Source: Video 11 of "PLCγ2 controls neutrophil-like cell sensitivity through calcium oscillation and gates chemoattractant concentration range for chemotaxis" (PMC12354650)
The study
The authors compare control human neutrophil-like HL60 cells (CTL) with HL60 cells stably knocked down for the phospholipase PLCγ2 (plcg2kd). They add the chemoattractant fMLP at different doses and follow signalling and the actin cytoskeleton in live cells by confocal microscopy.

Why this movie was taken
It is part of the test of actin assembly after uniform fMLP. Top row CTL, bottom row plcg2kd. Columns from left: F-tractin-GFP, a probe for F-actin (green); a plasma membrane marker (red); transmitted light; merge. Cells were plated on fibronectin-coated glass. fMLP is added at the beginning of the movie. The main text gives the dose as 0.1 nM, but the supplement's numbering is inconsistent and could mean 10 nM, so the dose is not certain. The clock is in minutes and runs from 0 to 2.953 min; the bottom row is black in the last frame, where only the top row is shown. Printed scale bars 5 µm.

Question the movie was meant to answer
Does the distribution of the F-actin probe change over time after fMLP is added, and does it differ between CTL and plcg2kd cells?

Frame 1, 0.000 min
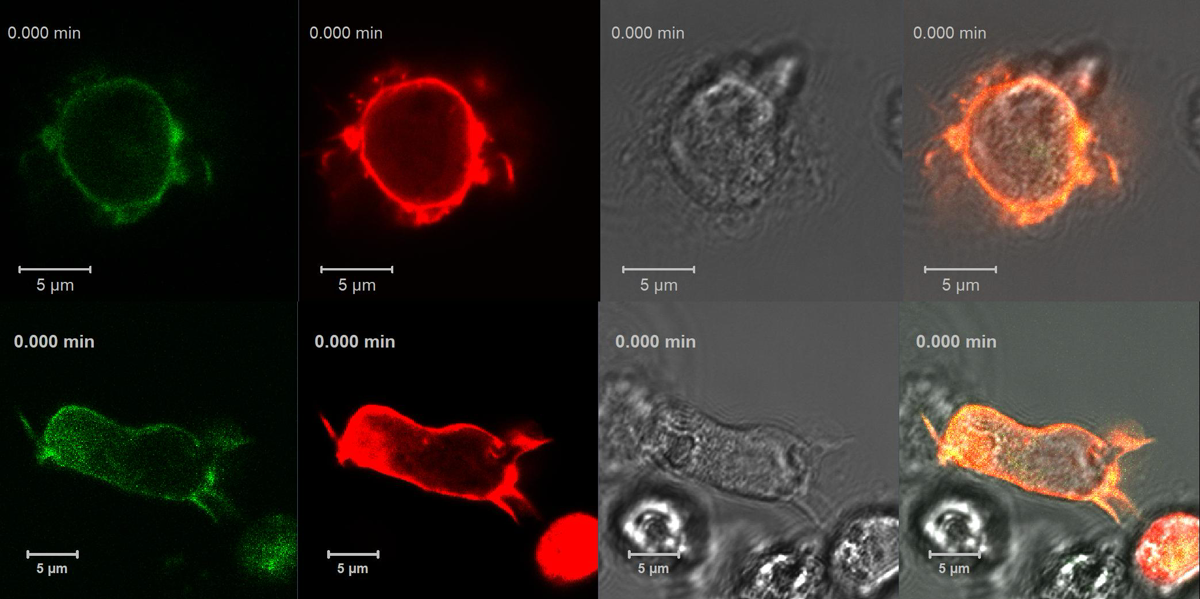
These are neutrophil-like HL60 cells, which hunt bacteria by sensing formylated peptides such as fMLP. In neutrophils generally, fMLP binds the receptor FPR1 and releases Gi βγ subunits. Ras, PI3K and Rac signalling then drives Arp2/3 to build branched actin, which pushes the membrane outward. Phospholipases C cleave PIP2 into IP3, which releases calcium, and DAG; these products can promote or restrain Ras and actin signalling. Because uniform fMLP gives no direction, the experiment asks how strongly each cell assembles F-actin, where, and for how long, and whether losing PLCγ2 alters that response.

At fMLP addition, the CTL cell is rounded, with F-tractin marking a thin cortical actin shell around a dim interior. Actin is richer in small tufts, but the membrane marker is also strong there, so folded membrane probably contributes. No single front dominates.

The plcg2kd cell is already elongated, with cortical F-tractin, pointed protrusions at both ends and more probe in one broad end. The membrane marker is also elevated in that end, so the focal plane may graze the cell surface there. Its spikes could be filopodia or retraction fibres. The two cells therefore start from different shapes, and that difference cannot yet be assigned to fMLP or to PLCγ2 loss.

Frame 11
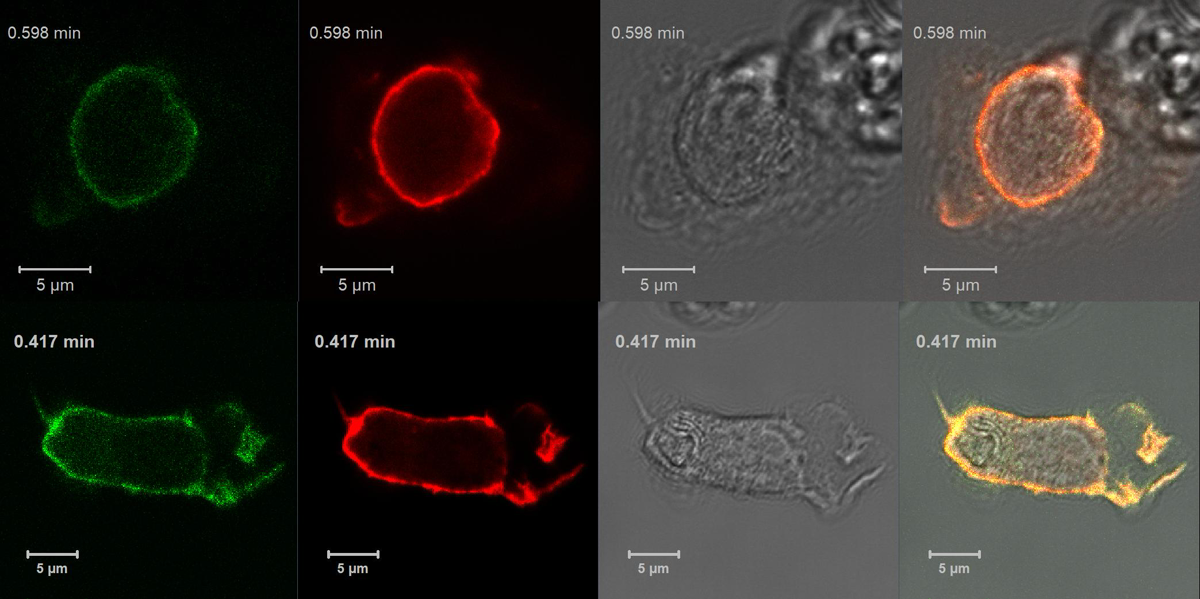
The plcg2kd cell is reorganising its actin into an active ruffling front. By 25 s, the end that bore the forked protrusions extends F-tractin-rich folds and loops outward. They look separate from the body in this optical section but are probably lamellar ruffles arching through it; in neutrophils, Rac-driven Arp2/3 branching builds such sheets. The opposite end draws in slightly and keeps its thin spike, so it is probably the rear and the spike a retraction fibre. F-tractin thickens along that end's cortex, peaking at about 5-10 s, when F-tractin summed over the cell in this section is up by about 30%, and most of the gain is gone by about 22 s. This could be a fast actin transient, but membrane marker clears from that end's interior meanwhile, so a changing focal plane may contribute. Transmitted light shows a ringed structure, roughly 4-5 µm across, already present inside that end.

The CTL cell, by 36 s, has lost most of its surface tufts and has a smoother outline of nearly unchanged area. F-tractin on its most tufted flank falls from nearly twice the rim average to only slightly above it. Short folds come and go around the cell; the clearest appears by about 20 s, closes into a loop, then opens into a faint curve. Cortical F-tractin shows no surge, though any very early peak could fall between the 5-s frames. Differing starting shapes still prevent attributing the contrast to PLCγ2.

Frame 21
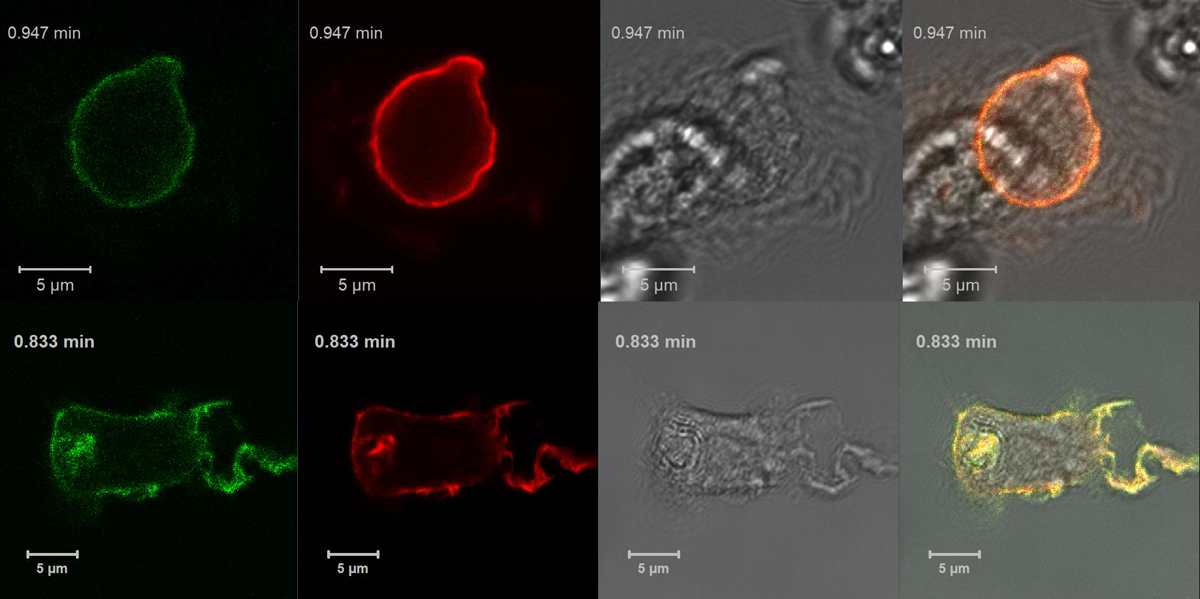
Both cells keep remodelling their surface actin, but on different scales. In the plcg2kd cell, between 25 and 50 s, the leading folds join into a long, convoluted F-tractin-rich sheet reaching the edge of the field, consistent with sustained Arp2/3-driven ruffling. The opposite end loses its thin spike, by retraction or by leaving the focal plane, and becomes blunt. A faint, blurred F-tractin veil appears beyond one of its corners from about 30 s, probably thin lamella out of focus. From about 38 s, an F-tractin patch also builds inside that end, at the ringed structure that transmitted light already showed there. Membrane marker appears with it, so it is probably folded surface or the wall of that structure coming into the optical section. Both signals weaken the reading of this end as a quiet rear, though a focus change could contribute.

The CTL cell makes briefer ruffles: one fold disappears by 42 s, while others appear on two further sides and fade within about 15 s. Meanwhile one shoulder grows steadily into a rounded knob, rich in membrane marker and enriched in F-tractin only to the same degree; it could be a ruffle, a bleb or an early polar protrusion. Cortical F-tractin shows no clear surge. The plcg2kd cell's larger ruffles fit stronger or longer-lasting actin assembly, but it started out polarised.

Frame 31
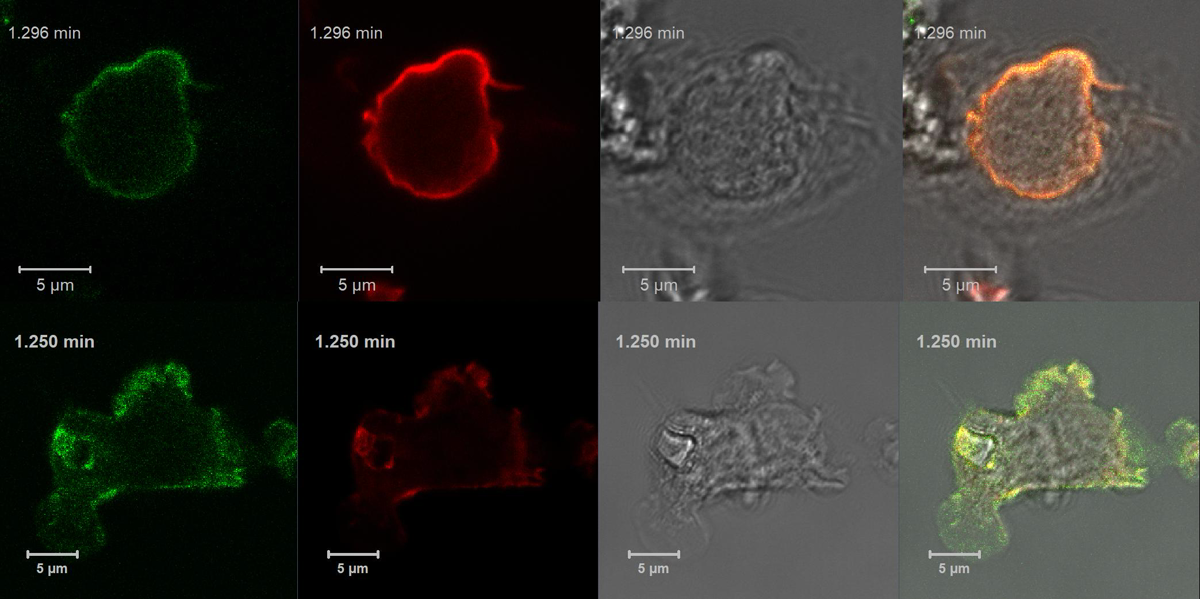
The plcg2kd cell now shows F-tractin-rich lamellae on several sides, so its starting axis no longer dictates where actin appears. From about 52 s a small tuft on one flank grows and widens into an F-tractin-rimmed lobe, and the blurred veil at the supposed rear sharpens into a thin lobe. The original front loses its long folds and becomes a broad, ragged edge. Much of this happens between about 60 and 65 s, when the outline in section grows by roughly a quarter on front, flank and rear together. Rapid spreading could do this, perhaps with poorly confined Ras/Rac activity, but lamellae already present may also have entered the focal plane. Over the same seconds the ringed structure in the rear abruptly turns refractile, and F-tractin and membrane marker outline a dark centre within it. It was there from the start, so it may be an older vacuole or invagination; a newly formed macropinocytic cup is not shown.

The CTL cell broadens its knob into a smooth cap whose rim carries about twice the F-tractin of the opposite pole by 78 s. Membrane marker rises almost as much there, so this is a mild polarisation or extra folded membrane. A fold beside the cap curls and fades within about 15 s, leaving a thin process at the cap's base, where one of its arcs joined the cell. Transmitted light shows a wavy skirt beyond the fluorescent outline, probably lamella outside the focal plane, so this section may underestimate the CTL actin response.

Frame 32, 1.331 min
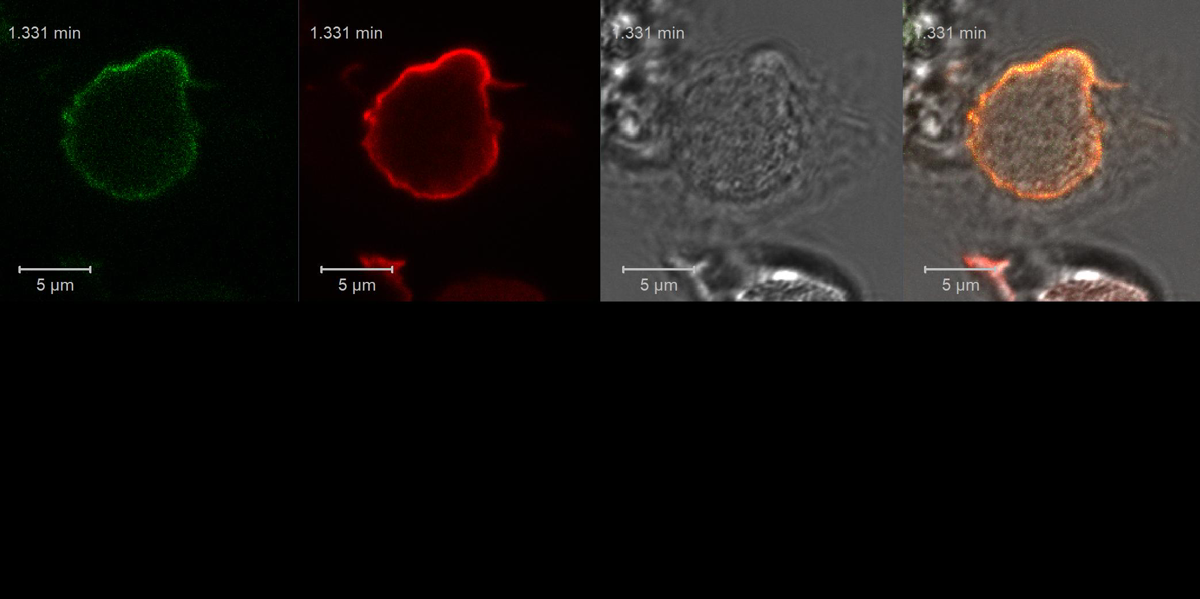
The CTL cell barely changes over these 2 s. It keeps its smooth cap, the thin process at the cap's base and a cortex outlined by both F-tractin and membrane marker. The cap's rim still carries about twice the F-tractin of the opposite pole, with membrane marker nearly as enriched. A cap that holds its shape this way fits a slowly evolving protrusion better than the folds that came and went earlier. Mean cortical F-tractin is unchanged, so nothing here suggests actin disassembly. A faint membrane-marker arc beside the cell has little matching F-tractin and may be another thin fold grazing the optical section.

A neighbouring cell moves further into view by roughly 2 µm or more, with a forked process rich in membrane marker but with little visible F-tractin. That is faster than neutrophils usually crawl, so it is probably loosely attached and drifting.

The plcg2kd row is now blank, so whether its multiple fronts resolve into one cannot be judged here; any later CTL change lacks a time-matched comparison while it stays blank.

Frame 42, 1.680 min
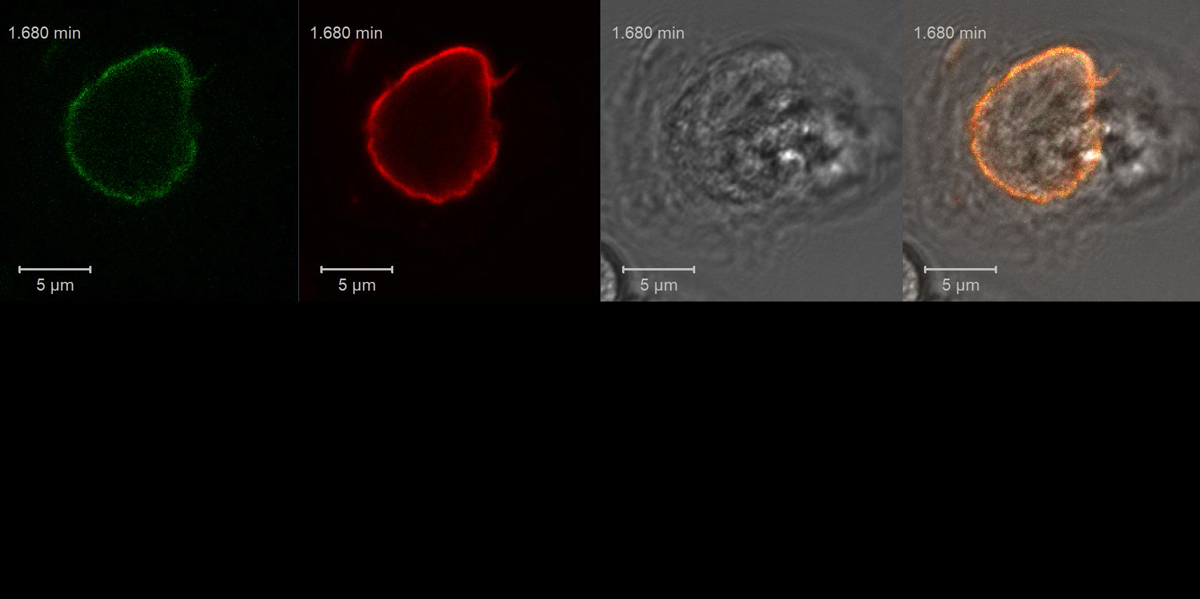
The CTL cell is smoothing its cortex and absorbing its cap into a broader, tapered end, and the cap's extra F-tractin fades as it does so. Between 80 and 101 s, the dip between cap and flank fills in, and most of the small bumps on that flank flatten. F-tractin at that end falls from about twice to about 1.3 times the level at the opposite pole. Membrane marker falls in step, so the cap behaves like a transient protrusion or fold that flattens out, rather than a pseudopod that stabilises into a front. This section shows no late actin surge. The thin process at the cap's base persists and tilts; as it began where a fold joined the cell, it is probably a remaining fold edge, though a filopodium is possible.

Transmitted light shows the wavy skirt more clearly, extending several micrometres beyond the rim, while faint membrane-marker patches come and go over it. These are probably ruffles rising from a spread lamella into the focal plane, so much of the actin response may lie lower.

Other cells sweep past within seconds, including the one with the forked process, supporting drift rather than crawling. The CTL cell stays put, consistent with firm adhesion to fibronectin.

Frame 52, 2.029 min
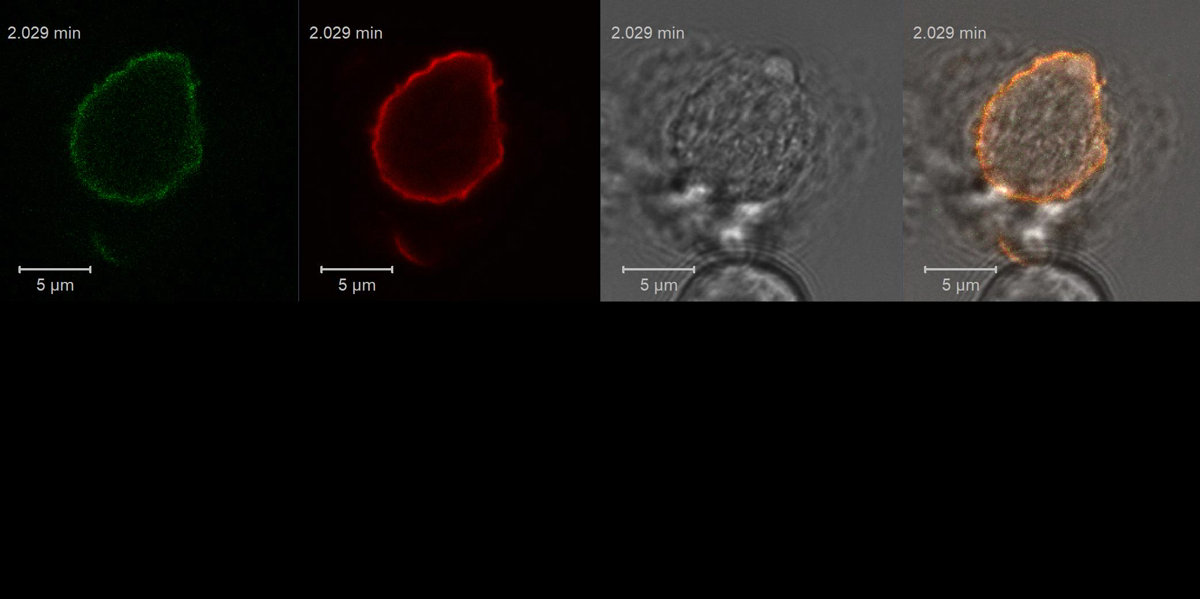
The CTL cell keeps rounding off its upper contour while actin-rich membrane still folds out at its margins. Between 101 and 122 s, the notch under the former cap fills in, leaving an egg-shaped body. The thin process there bends, then shrinks to a nub, probably by folding back into the surface or leaving the section. F-tractin remains a thin rim, only about 1.3 times higher at the tapered end than at the opposite pole and nearly matched by membrane marker, so no dominant front has formed.

That end contains a smooth, granule-free pocket about 2 µm across. The same smooth area has filled the cap since it was a young knob, so it is probably protrusion cytoplasm that excludes granules; a vacuole cannot be ruled out.

By 122 s, a curved fold carrying both F-tractin and membrane marker appears about 4 µm beyond the rim, where faint membrane signal had flickered. It is already shifting toward the cell, as ruffles often do when they travel back over a lamella. This supports ruffling from the low lamella, although a round cell and refractile material have drifted alongside. The fold does not follow the round cell's outline, but its owner remains uncertain.

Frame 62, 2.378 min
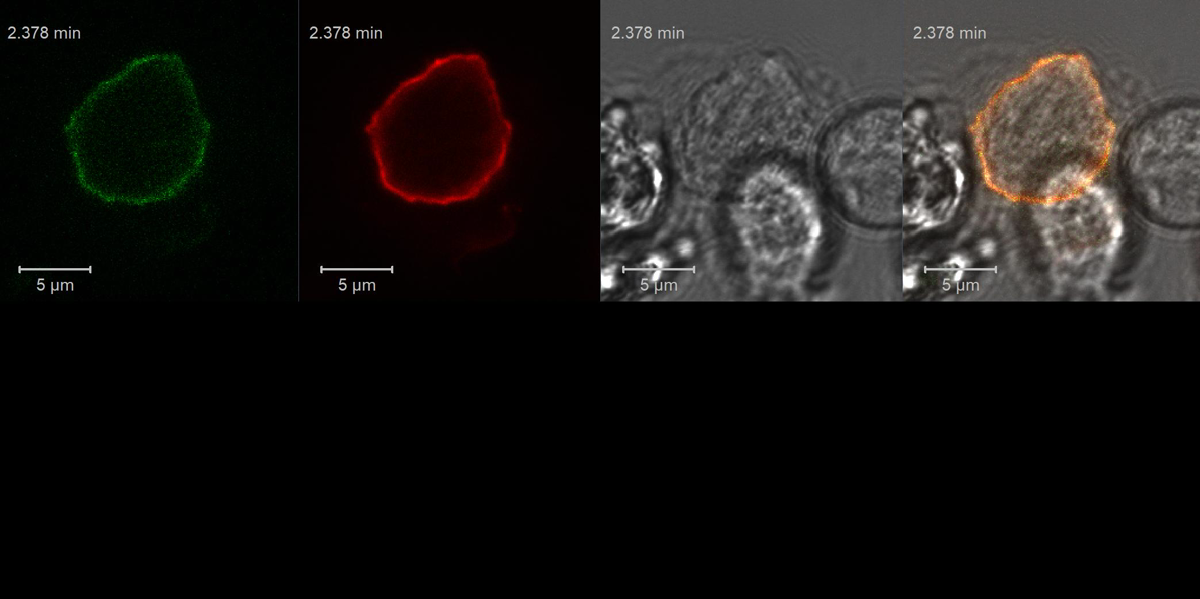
The CTL cell spreads slightly sideways, and its egg shape becomes angular. Its waist widens by about 0.7 µm while its two ends stay put, and a small point forms on each flank by about 132-136 s and persists. F-tractin and membrane marker follow this new contour together. The points are therefore probably small ruffles or places where the rim joins the lamella below, rather than new pseudopods. The tapered end's slight F-tractin excess disappears, leaving a nearly even rim, and its granule-free pocket becomes less distinct.

The fold beyond the rim travels toward the cell, from nearly 4 to about 2 µm away between 122 and 130 s, or roughly 0.2 µm/s, and fades by about 132 s. Separate small spots of membrane marker appear to either side of it and linger for a few seconds. Inward travel fits a ruffle folding back over the CTL cell's own lamella. The round cell meanwhile drifts off along a different path, which strengthens that reading. A fainter curved membrane-marker patch now lies on that side, but it overlaps a newly arrived cell, so its owner is unclear.

Drifting cells pass over and beside the CTL cell without displacing it, again suggesting firm adhesion. Its actin remains dynamic locally but unpolarised in this section.

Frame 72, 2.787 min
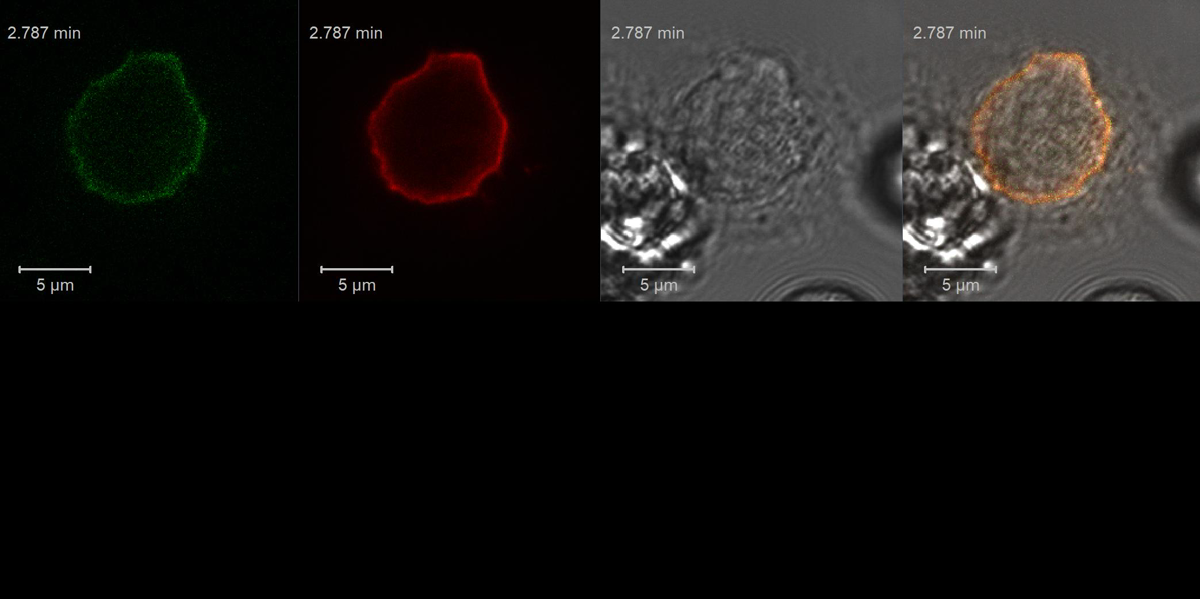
The CTL cell re-forms a distinct blunt lobe at its tapered end while the rest of its body rounds up. From about 150 s, a shallow dip deepens on one side of that end, and by 167 s the opposite side is also slightly concave. The tip broadens but barely advances, so local contour remodelling fits better than a pseudopod being pushed forward. F-tractin lines the lobe at the same level as the opposite pole, unlike the early cap. The small flank points soften, which supports short-lived surface folds.

As drifting cells clear one side, the wavy skirt is exposed around much of the body, strengthening the view that it is the CTL cell's own lamella. Small membrane-marker spots flicker over it, first below the body with faint F-tractin at about 150 s, then along another flank. They probably mark ruffle tips entering the section.

Rim F-tractin falls by nearly a fifth by 167 s, but the membrane marker falls by the same proportion. Bleaching or a focus change therefore explains the loss better than actin disassembly. Ruffling continues without a dominant front.

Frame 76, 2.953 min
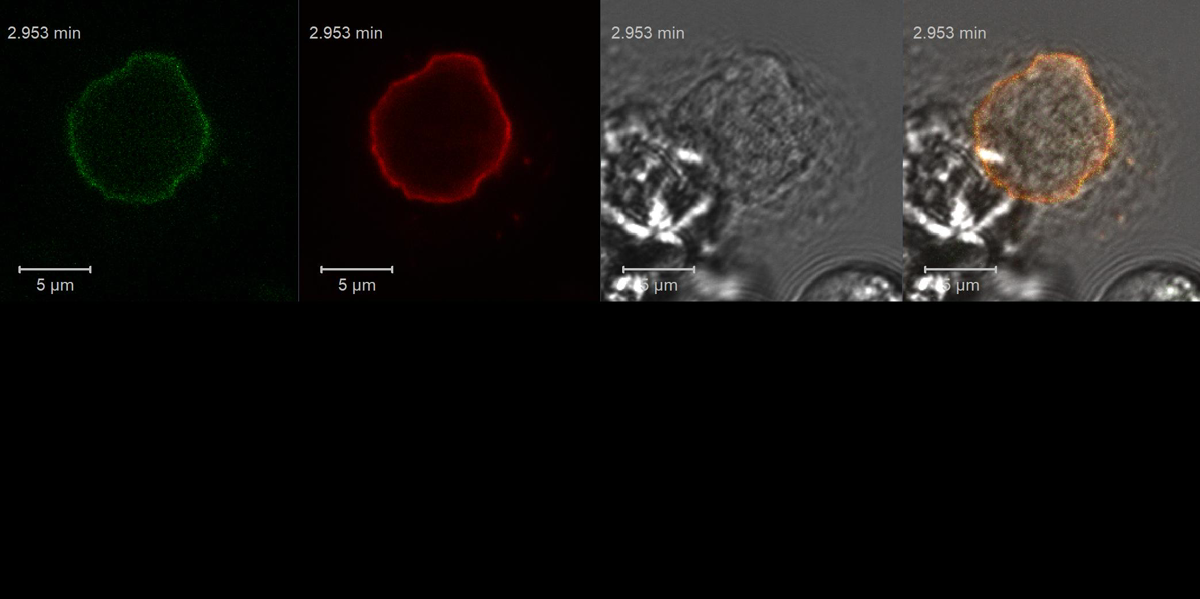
The CTL cell ends the movie still ruffling locally, without a dominant front. Over these last 10 s its blunt lobe stays in place and its tip rounds slightly, so it is not advancing as a pseudopod. The adjacent flank bulges by a fraction of a micrometre and a shallow dent deepens below it, consistent with local remodelling of the cortex. By 177 s, two small membrane-marker spots appear 1-3 µm beyond the rim, over the wavy skirt; at least the nearer has faint F-tractin. They probably mark ruffle tips rising from the lamella, although small debris cannot be excluded.

Rim F-tractin does not weaken further, so the earlier hint of actin loss is not supported.

Within the shared first 75 s, the plcg2kd cell made larger, more numerous F-tractin-rich protrusions, consistent with PLCγ2 restraining actin assembly. One cell per condition, different starting shapes and possibly different section heights leave that unproven, and the duration of the plcg2kd response is unknown.

